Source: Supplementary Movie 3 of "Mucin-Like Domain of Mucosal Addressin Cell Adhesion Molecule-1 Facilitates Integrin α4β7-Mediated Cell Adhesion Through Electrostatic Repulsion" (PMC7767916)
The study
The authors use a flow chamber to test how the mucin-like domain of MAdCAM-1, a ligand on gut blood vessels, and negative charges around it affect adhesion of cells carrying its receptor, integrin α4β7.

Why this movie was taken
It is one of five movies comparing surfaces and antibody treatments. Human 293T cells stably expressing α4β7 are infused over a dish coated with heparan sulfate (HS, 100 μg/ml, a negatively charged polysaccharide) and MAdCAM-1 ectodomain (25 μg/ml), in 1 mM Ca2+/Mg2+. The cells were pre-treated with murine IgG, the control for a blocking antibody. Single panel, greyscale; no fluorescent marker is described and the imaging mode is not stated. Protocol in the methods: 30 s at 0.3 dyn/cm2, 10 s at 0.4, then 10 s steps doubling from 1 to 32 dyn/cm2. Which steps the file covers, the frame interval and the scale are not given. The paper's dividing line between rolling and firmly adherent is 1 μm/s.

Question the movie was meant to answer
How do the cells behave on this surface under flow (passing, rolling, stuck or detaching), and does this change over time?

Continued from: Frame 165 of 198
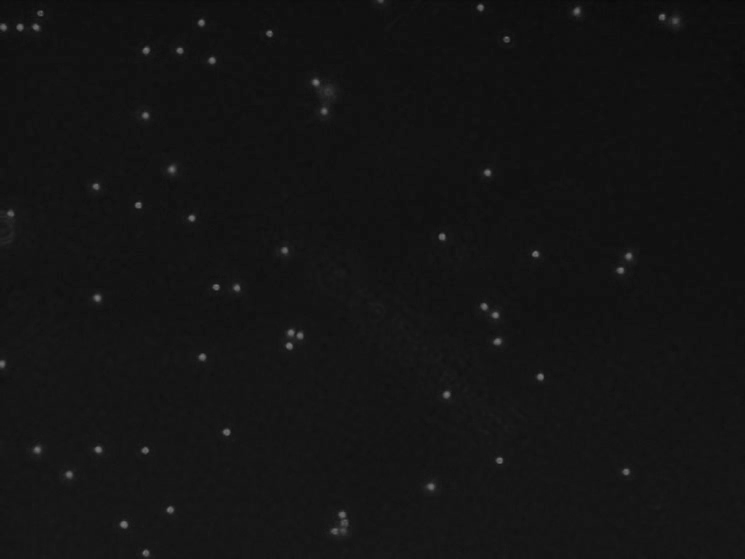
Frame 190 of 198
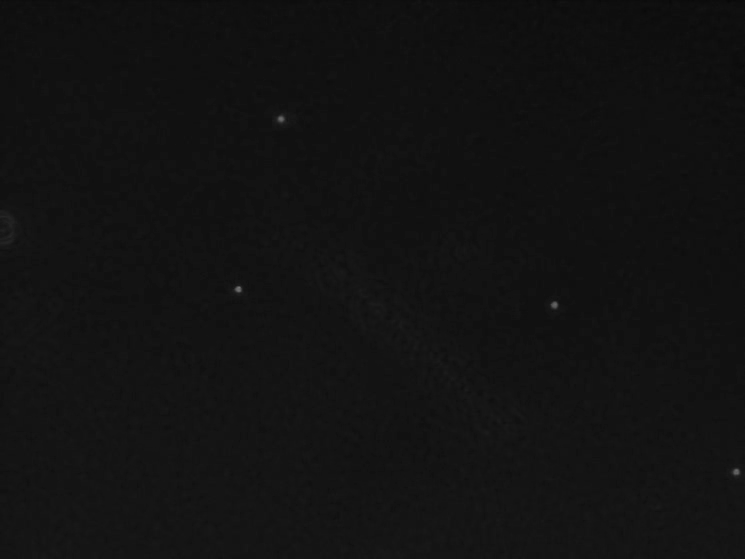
Α4β7 now sustains rolling in almost every bound cell, then fails across the population at what is probably the top step, 32 dyn/cm2. Until frame 182 nearly all cells roll, typically about ten diameters, and the count slips only from just under sixty to about fifty. Before the collapse, a trio loses two members while one rolls on, and the group of four tumbles about five diameters, then vanishes.

At frame 183, twenty frames after the last step, more than twenty cells vanish in one frame, leaving about thirty. The survivors lurch about one diameter, then roll at roughly half their earlier speed for several frames. Force may have recruited bonds in those that held, although flow may not have reached its nominal value. Between frames 187 and 190 most of these are lost too, leaving four.

Strong early arrest did not protect cells: one nearly fixed single shifts one or two diameters and is then gone. The four survivors, all singles, include one that moved under three diameters and one that rolled about sixteen. Bond replacement may therefore matter as much as immobility, although failure of the coating itself could also release cells.

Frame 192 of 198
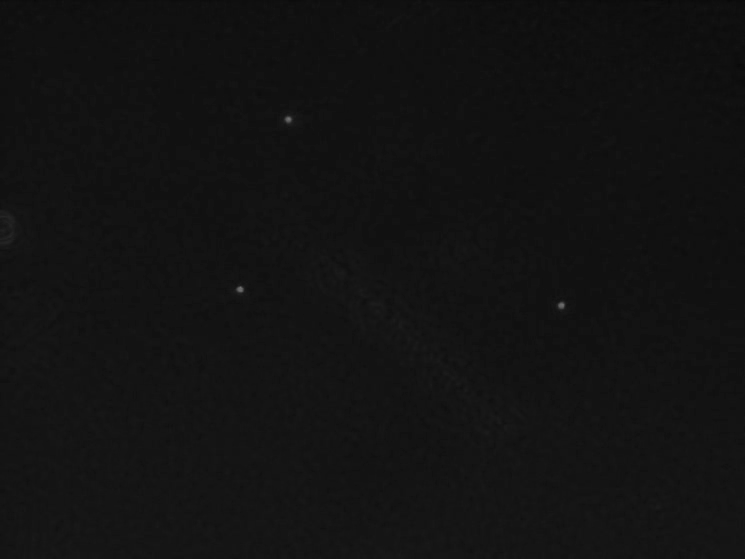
Α4β7 still keeps three of the four survivors on MAdCAM-1, and all three are moving downstream, so what remains is rolling rather than fixed arrest. Two advance by nearly one cell diameter over the two frame intervals, while the third creeps only about a fifth of a diameter, shared between both. They stay compact and make no large jumps, but each moves somewhat farther in the second interval than in the first. Probably each still forms new bonds nearly as fast as the loaded trailing ones break, with the slow cell holding more or longer-lived bonds.

The fourth cell is gone by the next frame. It was only about one diameter from the downstream edge, so it may have rolled out of view. That would require a faster step than the others took, and detachment is equally possible.

No free cell or new capture appears. That these singles outlast the collapse argues against complete loss of the coating, at least beneath them.

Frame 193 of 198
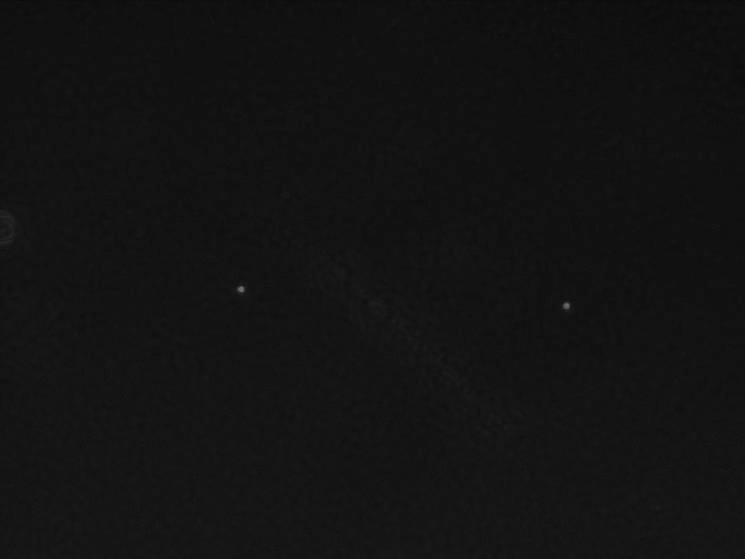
Α4β7 loses one of its last three cells here, and this is a true detachment. The cell vanishes between frames from well inside the field, dozens of diameters from the downstream edge, with no neighbour touching it and no compact cell newly held farther along. It was compact and round one frame earlier, though it had just quickened, so its last MAdCAM-1 bonds probably failed in quick succession. Once one loaded bond breaks, the force shifts to the few remaining, and at this shear a freed cell could clear the field before rebinding.

The other two still hold, and their motion differs as before. The downstream cell rolls on by about two-thirds of a diameter, faster than in the frames just before, while the other creeps about a tenth. The lost cell was therefore the second of the two faster rollers. Steady rolling did not guarantee survival, just as early arrest did not. Since one cell quickens while the other does not, gradual loss of bonds on the faster cell explains this better than another shear step.

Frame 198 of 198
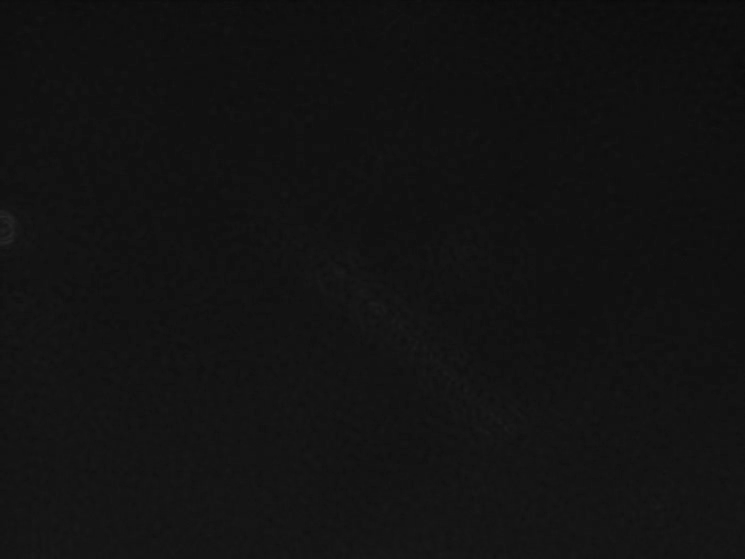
Α4β7 loses its last hold on MAdCAM-1, and no recognisable bound cell remains at the end; the unchanging ring at the upstream edge is probably debris or an optical artefact. The downstream roller goes first, missing by the next frame. It was more than twenty diameters inside the field and showed no compact recapture, so it almost certainly detached.

The slow cell outlasts it. It creeps about a tenth and then a fifth of a diameter per frame, slips downstream by roughly half a diameter, appearing smaller and fainter, and is gone one frame later. That quickening suggests stepwise failure: some bonds gave way, and the rest then probably carried too much force. The dimming could mean that the cell shifted in focus or left during the exposure.

This cell was among the earliest captures and moved only about seven diameters in all. Although early arrest did not protect other cells, the slowest survivor lasted longest, fitting more or longer-lived bonds. Overall, this surface supported capture, near-arrest that gave way to rolling as shear rose, then complete detachment, presumably at the highest shear. Heparan sulfate's own contribution needs the comparison surfaces.

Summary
Integrin α4β7 on 293T cells binds MAdCAM-1 to pull cells from flow. Reversible bonds let some cells roll, and more or longer-lived bonds probably hold others nearly still. After flow speeds up early on, capture outpaces loss, and bound cells rise from about ten (frame 16) to about ninety-five (frames 81–82). Bound cells then lurch forward together every twenty frames, at 83, 103, 123, 143, 163 and 183, and free cells show a smaller step at 63. This matches the whole protocol (0.4, 1, 2, 4, 8, 16 and 32 dyn/cm2) at about 0.5 s per frame, although shear itself is not displayed. New capture nearly stops at 1 dyn/cm2. About half of the cells stay nearly still through 2 dyn/cm2; rolling dominates from 4 and is almost universal at 16. Losses are modest until bursts at frames 163 and 183. Four cells remain at frame 190 and none at 198.

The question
Behaviour clearly changes: cells pass, are captured, hold or roll, then nearly all roll, then detach. If a cell is about 14 μm across, 1 μm/s is about 0.7 diameter per ten-second step. By that measure about four in ten bound cells count as firmly adherent at 0.4 dyn/cm2, half at 1 and 2, three in ten at 4, one in six at 8 and almost none at 16. The scale is a guess, but the trend is not.

The companion movies help. Tracking finds no held cell on heparan sulfate alone, or on this surface after Act-1 blockade, so capture here depends on MAdCAM-1 and α4β7. On MAdCAM-1 without heparan sulfate, fewer cells accumulate (peak just under fifty, against about eighty-five by the same method). More stay nearly still, however (about 70% at 0.4 and 25% at 16 dyn/cm2), and about twenty remain at the end. Heparan sulfate therefore goes with more capture but weaker arrest. With one movie per condition, differences in cell supply or ligand density cannot be excluded.

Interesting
First, bound cells adapt to moderate shear. At 1 and 2 dyn/cm2 they lurch, then creep slows again within about five to ten frames; at 4 typical speed rises about tenfold and stays high. Rising force may first recruit bonds, then break them faster than they re-form. In lymphoid cells, α4β7–MAdCAM-1 tethers behave as catch bonds that become slip bonds, with slowest rolling near 0.3 dyn/cm2 (PMC10670920). I am confident of the pattern, less of the cause. Track cells at different MAdCAM-1 densities with logged shear.

Second, groups and collisions often precede loss, but the group of four tumbles on until about frame 170. Shared drag could overload a few anchors, and tumbling could renew bonds. I am fairly sure of the events, less of the cause. Compare survival of singles and groups in a well-dissociated suspension.

Third, survivors of the last step lurch, then roll at about half their earlier speed, although nominal shear has doubled. Bonds may strengthen, or flow may fall short. Rollers were among the last four, yet the very last cell was an early, slow capture, and at least two of the last cells quickened before vanishing, suggesting stepwise bond loss. Confidence is low with so few survivors. Log pressure, measure α4β7 on each tracked cell, and check the coating afterwards.

